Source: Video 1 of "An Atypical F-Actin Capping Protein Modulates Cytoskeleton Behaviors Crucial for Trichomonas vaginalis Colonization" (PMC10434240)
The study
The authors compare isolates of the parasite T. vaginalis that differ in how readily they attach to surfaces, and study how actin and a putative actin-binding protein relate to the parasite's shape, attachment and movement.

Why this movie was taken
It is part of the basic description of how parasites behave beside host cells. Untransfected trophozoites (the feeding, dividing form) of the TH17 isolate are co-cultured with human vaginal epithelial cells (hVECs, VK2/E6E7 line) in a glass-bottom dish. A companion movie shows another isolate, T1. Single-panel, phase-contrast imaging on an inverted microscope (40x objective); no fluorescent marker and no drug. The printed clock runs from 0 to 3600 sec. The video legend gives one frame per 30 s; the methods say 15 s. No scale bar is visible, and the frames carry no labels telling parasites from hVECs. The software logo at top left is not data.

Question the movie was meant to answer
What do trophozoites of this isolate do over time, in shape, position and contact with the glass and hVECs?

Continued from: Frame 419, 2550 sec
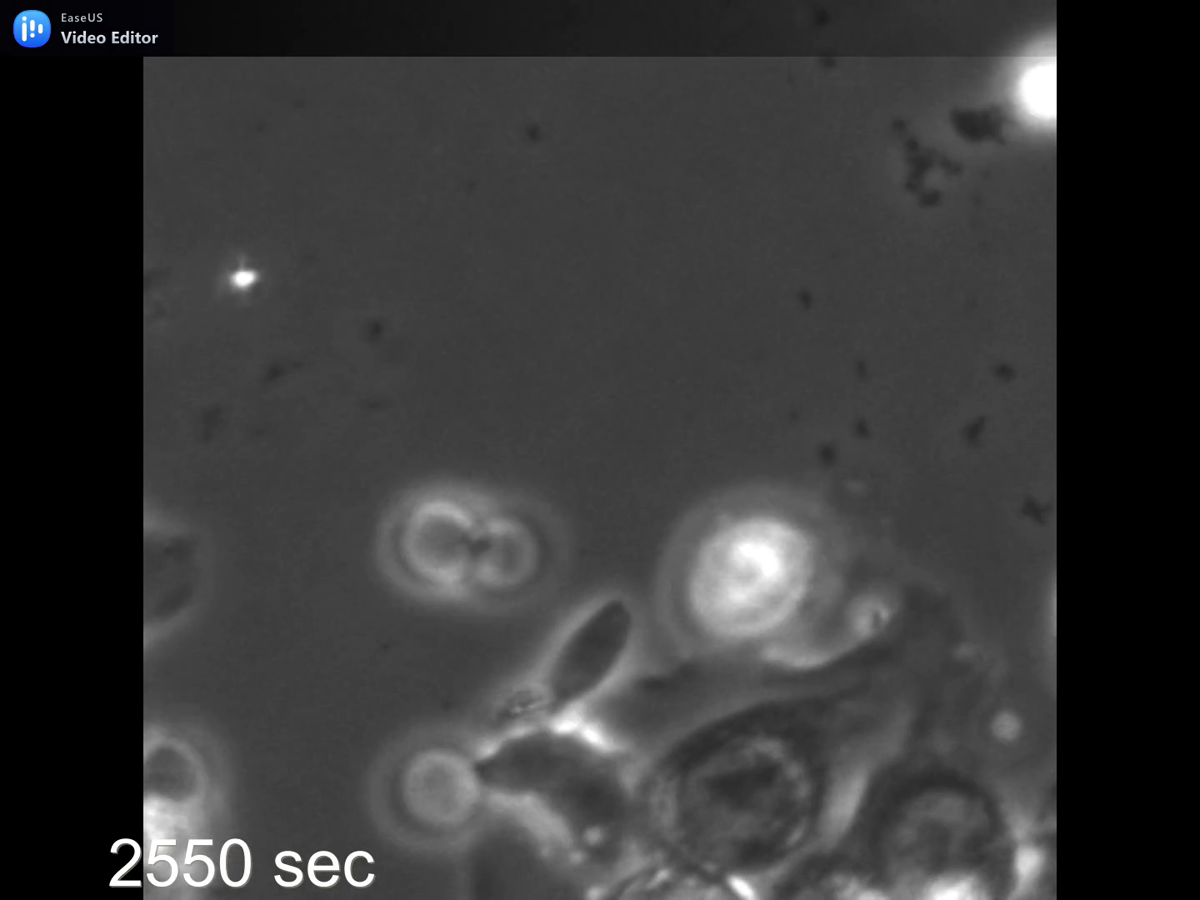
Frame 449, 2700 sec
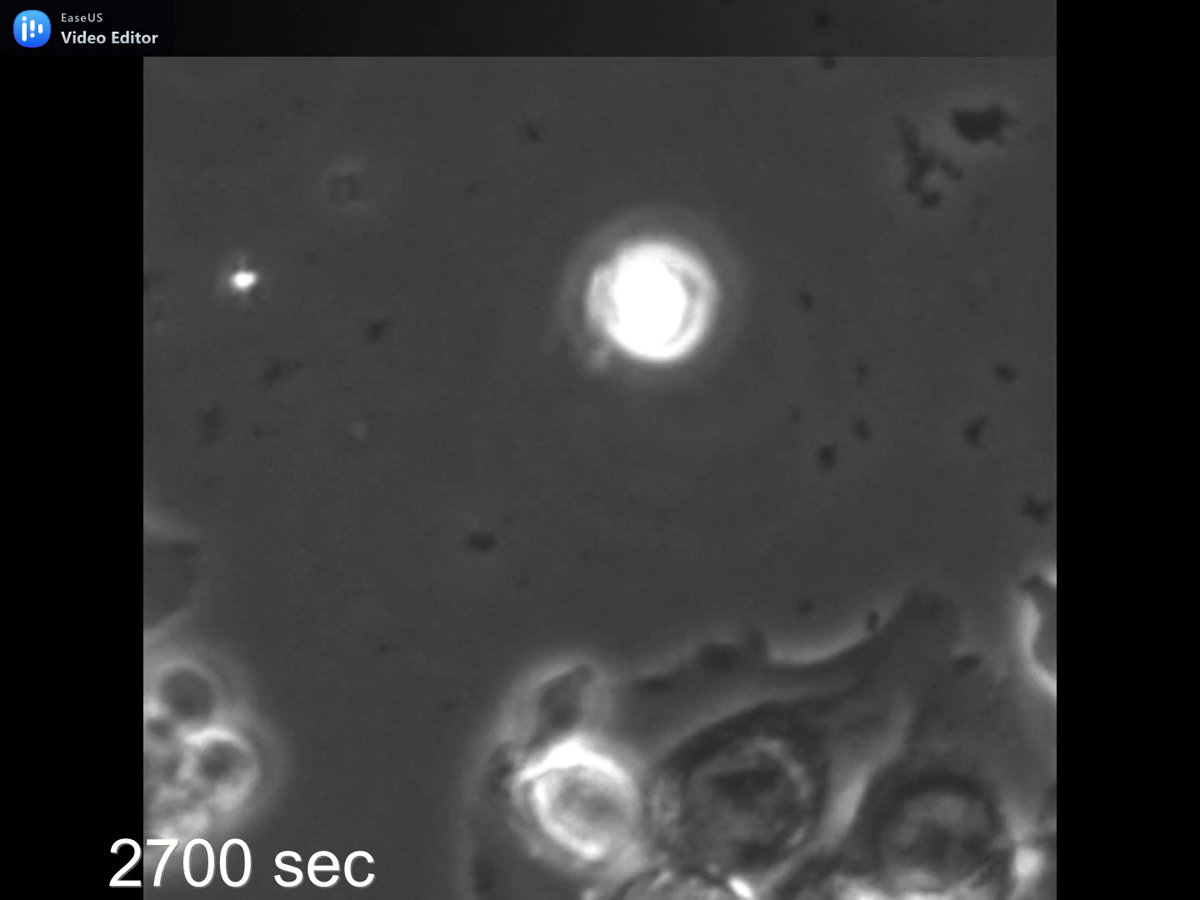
The two attached cells on the host margin pull in together, while the floating cells around them turn over. The granular cell first narrows into a wedge, its two bright edges thickening and converging on the point that still faces open glass while its interior pales. Only in the last step does the point disappear as the cell becomes a bright-rimmed ball beside the epithelial nucleus. Thickening before rounding favours cortical contraction, probably actomyosin-like, although an overlying cell could add to the final brightness. The spindle-shaped neighbour first holds its form, then shortens into a pointed leaf and finally a blunt, haloed body, still anchored at its base. Its elongation was therefore reversible, as expected of a remodelling trophozoite, though tilting could contribute.

The joined pair leaves abruptly without visible division. The dark spot at its junction remains on the glass, so it was probably debris rather than a furrow.

The large bright cell over the host also leaves, exposing lamella that is serrated on one side, where the host is refilling vacated space, and smoothly concave on the other. New rounded cells arrive over the glass and at the far margin, without spreading.

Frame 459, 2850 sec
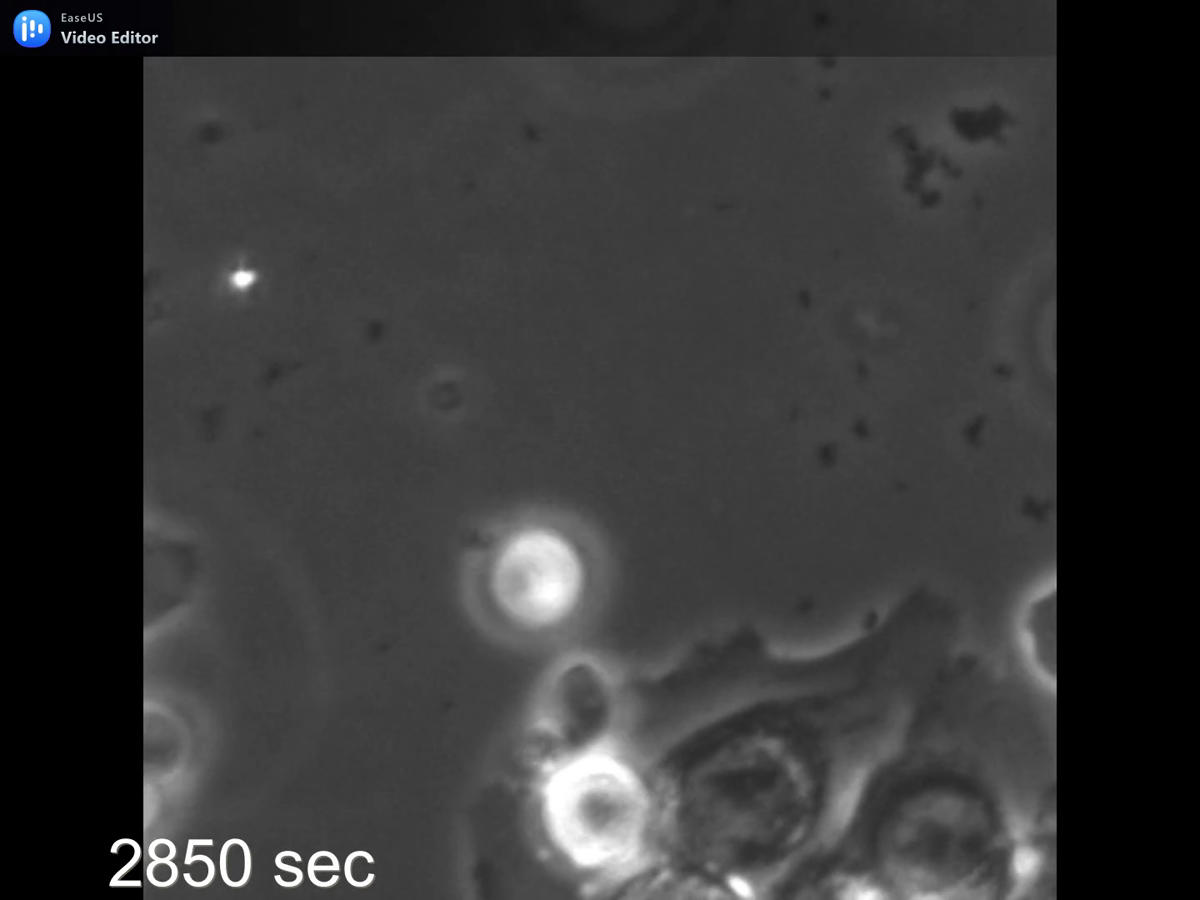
The two attached cells on the host margin complete the pulling-in begun in the last interval, in one abrupt step, so their order is not resolved. The granular cell becomes a smaller, thick-rimmed ball beside the epithelial nucleus, while its leaf-shaped neighbour becomes a smooth oval with a complete bright rim. Cortical contraction with loss of spread contact probably explains both, and because no bright body covers the granular cell, its brightness now looks like true thickening. The irregular material shifts inward with the pair, suggesting it is attached to them rather than to the glass. They remain in contact, so rounding has not meant detachment.

The large bright cell leaves the open glass, and a smaller, haloed round cell appears close to the oval neighbour. They could be the same cell at a different height, or two cells exchanged by swimming or drift. Most of the far-margin cluster also goes, confirming weak attachment. The serrated epithelial lamella stays spread, without visible damage.

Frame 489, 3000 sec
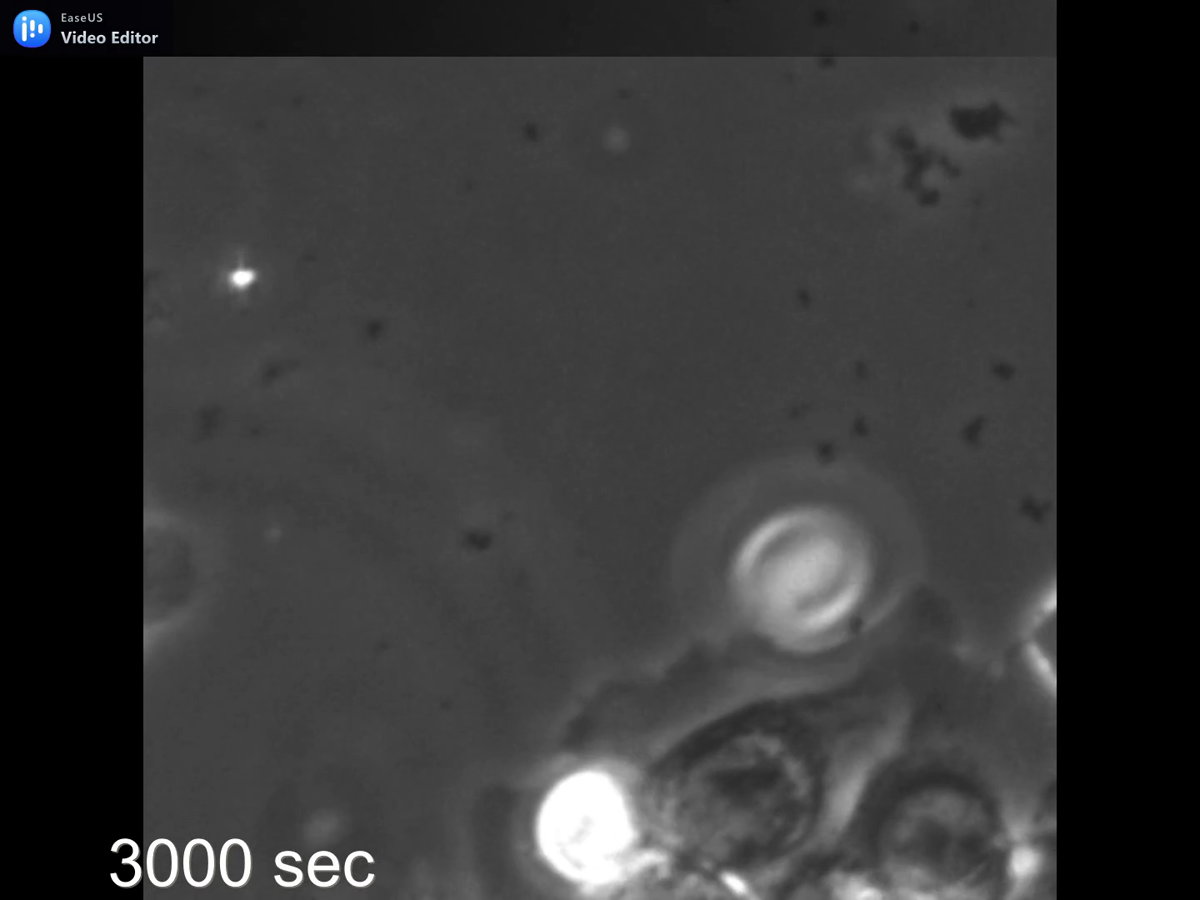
The granular cell keeps contracting on the host margin, while its oval neighbour loses its separate place there. The neighbour first holds its shape as the irregular material at its base darkens and lengthens. The oval then disappears from its outer position, and a small bright body appears between the granular cell and the host lamella. This could be the neighbour folding inward over its anchored base, or a different cell arriving. Bright bodies briefly crowd both sides of the granular cell, then leave, and no separate neighbour remains visible. Detachment seems likeliest, though it could be hidden by the granular cell; engulfment was not seen.

The granular cell ends as a uniformly bright ball, its dark centre lost, probably from further thickening, although an overlying cell could contribute. It has still not left the host. Where the neighbour sat, a dark, serrated lamella is now visible, so the host edge survived the contact or has spread into the vacated space.

Floating cells turn over without spreading, one ending above the lamella's outer edge.

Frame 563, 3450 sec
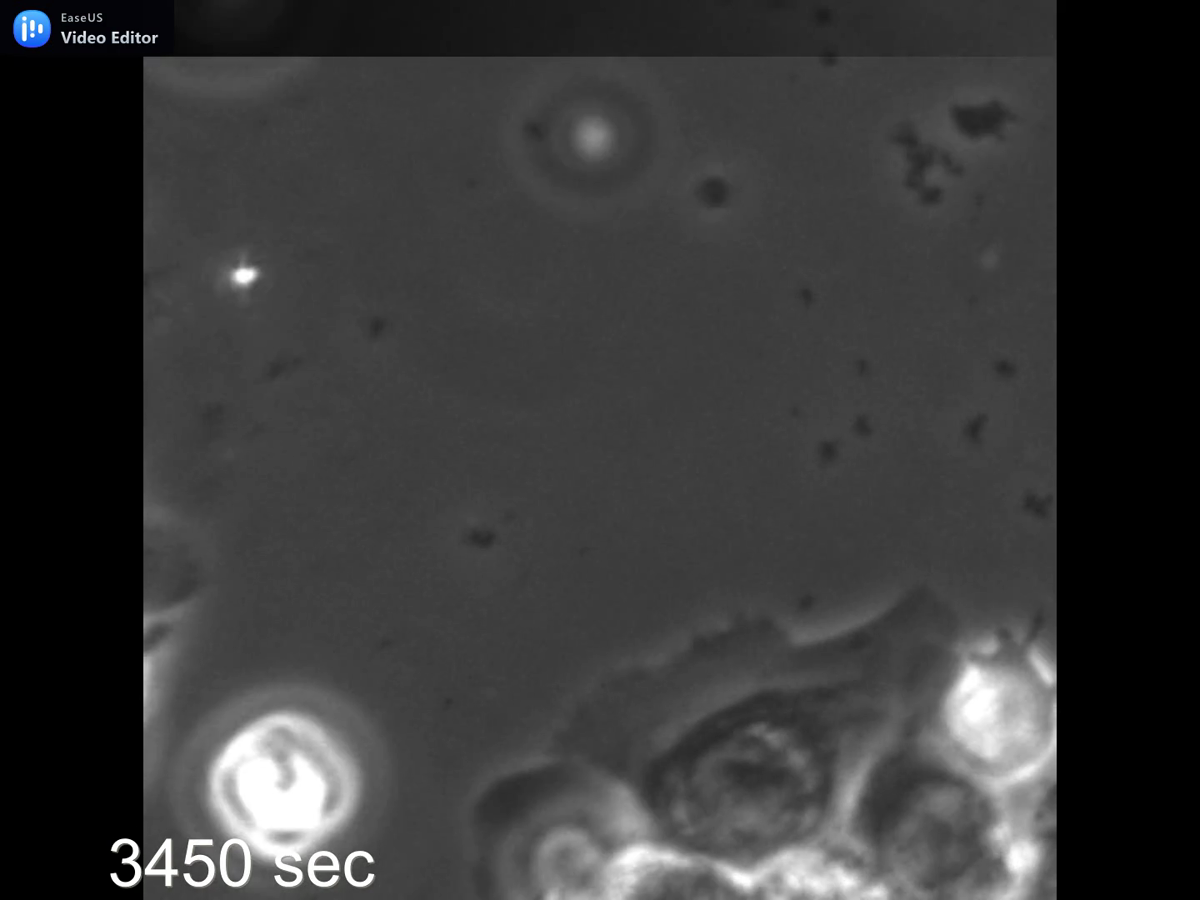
The granular cell gives up its rounded state and flattens again, so its earlier contraction was probably reversible. Its dark interior first reappears within a bright rim, then the ball becomes angular, and within a further step only a low outline with bright creases marks its place, until no separate ball remains beside the epithelial nucleus. This loss of thickness over several steps favours cortical relaxation and re-spreading over sudden detachment, although the cell could also have slipped into the bright, scalloped row below, where I can no longer identify it with confidence.

Late in the interval, a thin, flat extension beyond its former place gains a dark, lens-shaped patch, which broadens into a smooth lobe beside a ringed, rounded body. A spreading trophozoite would fit, as would local thickening of an epithelial edge.

Near the other end of the epithelial lamella, an angular, bright-rimmed cell that already lay at the field edge extends further into view, probably by crawling. A thick, rounded body then occupies its place, either that cell contracted or another overlying it. Floating cells still turn over without spreading, and the epithelial nucleus and serrated lamella keep their place.

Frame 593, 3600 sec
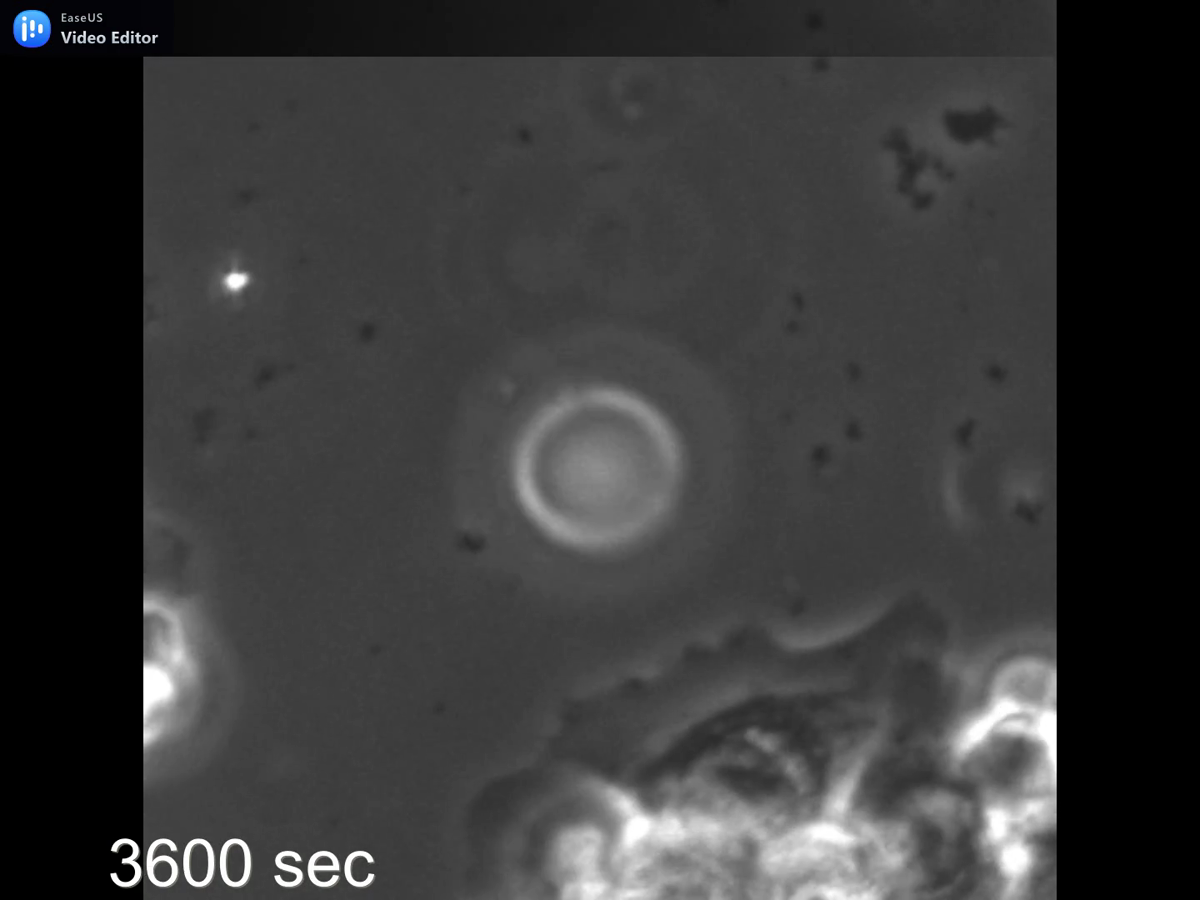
Loosely attached cells gather over the epithelium, while its own lamella holds its grip on the glass. The bright mass along the lower border grows in steps until it laps over the near side of the nuclear region. Rounded trophozoites collecting on the host or on each other would explain this; epithelial blebbing or rounding beneath them cannot be excluded. In other work, TH17 parasites on these cells pass from single attachment to clusters over the same hour [PMC9810166]. The granular cell cannot be picked out within the mass, so its fate stays unknown.

Near the lamella's far end, the thick body gives way early to the angular outline, favouring an overlying cell over contraction. Bright, rounded material then covers it again. The lens-shaped patch persists as a smooth lobe, so it is stably attached.

Over open glass, the large bright cell leaves, a small elongated one appears only briefly, and a ringed cell ends above focus. None spreads. Over the hour, then, most rounded cells made only passing contact, a few probable parasites crawled or remodelled on the host, and the lamella lost and partly regained ground without detaching.

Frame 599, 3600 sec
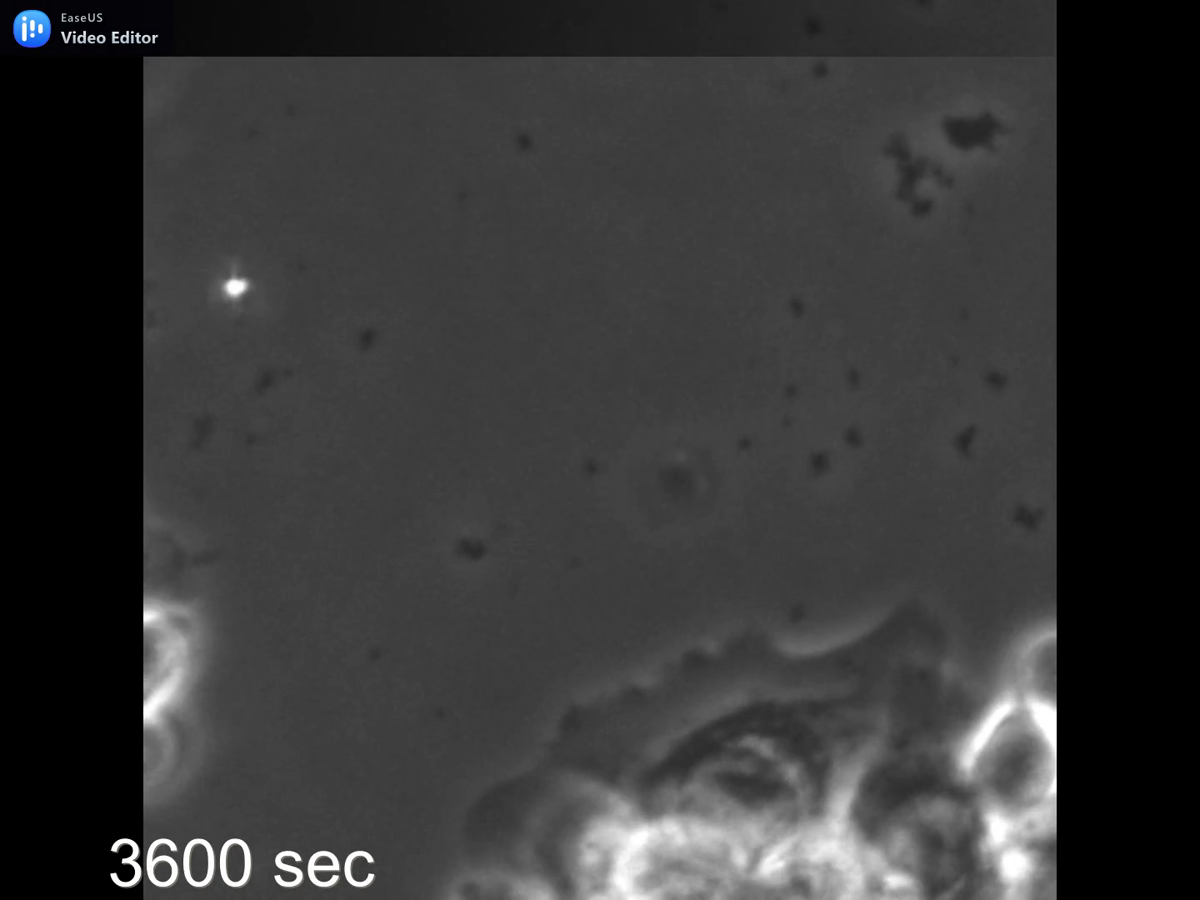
The floating population turns over once more in a single abrupt step, while the epithelial cell keeps its grip on the glass. The large ringed cell leaves the open glass, uncovering only fixed specks and a faint ring from another cell far out of focus. It was therefore suspended above the glass rather than attached, though swimming and drift cannot be told apart.

On the host, the bright mass regroups into rounded bodies along the lower border with almost no change in its extent. Such quick rearrangement fits loosely held trophozoites, but epithelial blebs could also shift this fast. The granular cell still cannot be identified. At the lamella's far end, the overlying round body shifts outward and exposes the angular cell, which has kept its place, so the two differ in how firmly they are held. The bright cell at the opposite margin gives way to two rounded outlines, by exchange or rearrangement; division was not seen.

The lens-shaped lobe, host nucleus and serrated lamella persist, with no visible damage.

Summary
*T. vaginalis* and the epithelium meet through reversible adhesion: rounded cells stay mobile, while attached cells probably use actin protrusion and contraction to crawl and reshape. Throughout the hour, rounded cells, probably trophozoites, come and go over the glass, many above focus and almost none spreading. A large granular cell, probably an amoeboid trophozoite but never firmly identified, reaches the epithelial lamella by about 300 sec and climbs onto its margin by 750 sec. It holds its place there while rounded cells land on and beside it (900–1200 sec), compacts (1350–1500 sec), elongates (1950 sec), crawls along the margin by 2250 sec, and rounds up beside the nucleus at 2700–3000 sec. It appears to flatten again by 3450 sec, then is lost among other cells. A second granular cell extends onto glass and retracts (750–2250 sec). A smaller attached neighbour elongates, rounds and disappears (2550–3000 sec). Bright cells gather over the epithelium near the end. The epithelial cell stays attached with no clear tear, but part of its lamella draws back while the granular cell lies on it and partly regrows once the cell has moved away.

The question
The movie answers partly. Most probable TH17 trophozoites stay rounded and make brief contact: the open glass exchanges cells between 0, 1200, 2700 and 3600 sec without filling with spread cells. A few probable parasites attach, switch between flat and rounded shapes, and crawl on glass or the host margin; the granular cell shows this at 300, 1500, 1950, 2250 and 2700 sec. In the companion movie of the nonadherent T1 isolate, the many cells over open glass stay rounded throughout, which supports reading the shape-changing cells here as amoeboid TH17 parasites. Other work describes TH17 as mainly amoeboid and adherent, with few free swimmers [PMC9810166], so this field may over-represent passing cells. Contact with host cells can last over half an hour, and bright bodies cover the lower epithelium at 3600 sec. Unlabelled cells, exchange between frames and unresolved flagella leave identity, swimming versus drift, and position above or beneath the host uncertain. One field cannot give an attachment rate.

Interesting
1. The granular cell compacts, elongates, crawls and rounds up without leaving the host (1350–3000 sec). Some adhesions may survive contraction, letting it move along the margin. I am moderately sure of these shape changes, less of the cell's identity, and brighter phases before 1200 sec were probably other cells lying over it. Labelled parasites with an actin reporter, imaged by interference reflection, would show which contacts persist.

2. The epithelial lamella, gently convex at 0 sec, has a concave edge by 2250 sec, roughly half a nuclear length inside its first position where the granular cell had sat. After that cell moves off, a serrated ledge spreads back into part of the space (from about 2400 sec). Contact may peel, pull on or block the lamella, but ordinary retraction and regrowth would look similar, and the retraction itself was hidden. I am confident of the loss and partial recovery, not the cause. Traction-force imaging with and without parasites would test it.

3. Clusters arrive and leave abruptly, while bright cells accumulate over the epithelium late. Parasites may stick to one another and land in groups, or convection may collect cells. In other work, TH17 on these epithelial cells moves from single attachment to aggregates within 60 min, and lactose, a competitor for galectin binding, reduces this [PMC9810166]; that fits the late gathering but does not show its cause here. My confidence is low. Fast three-dimensional imaging of labelled parasites, with inert beads as a flow control, would separate these.

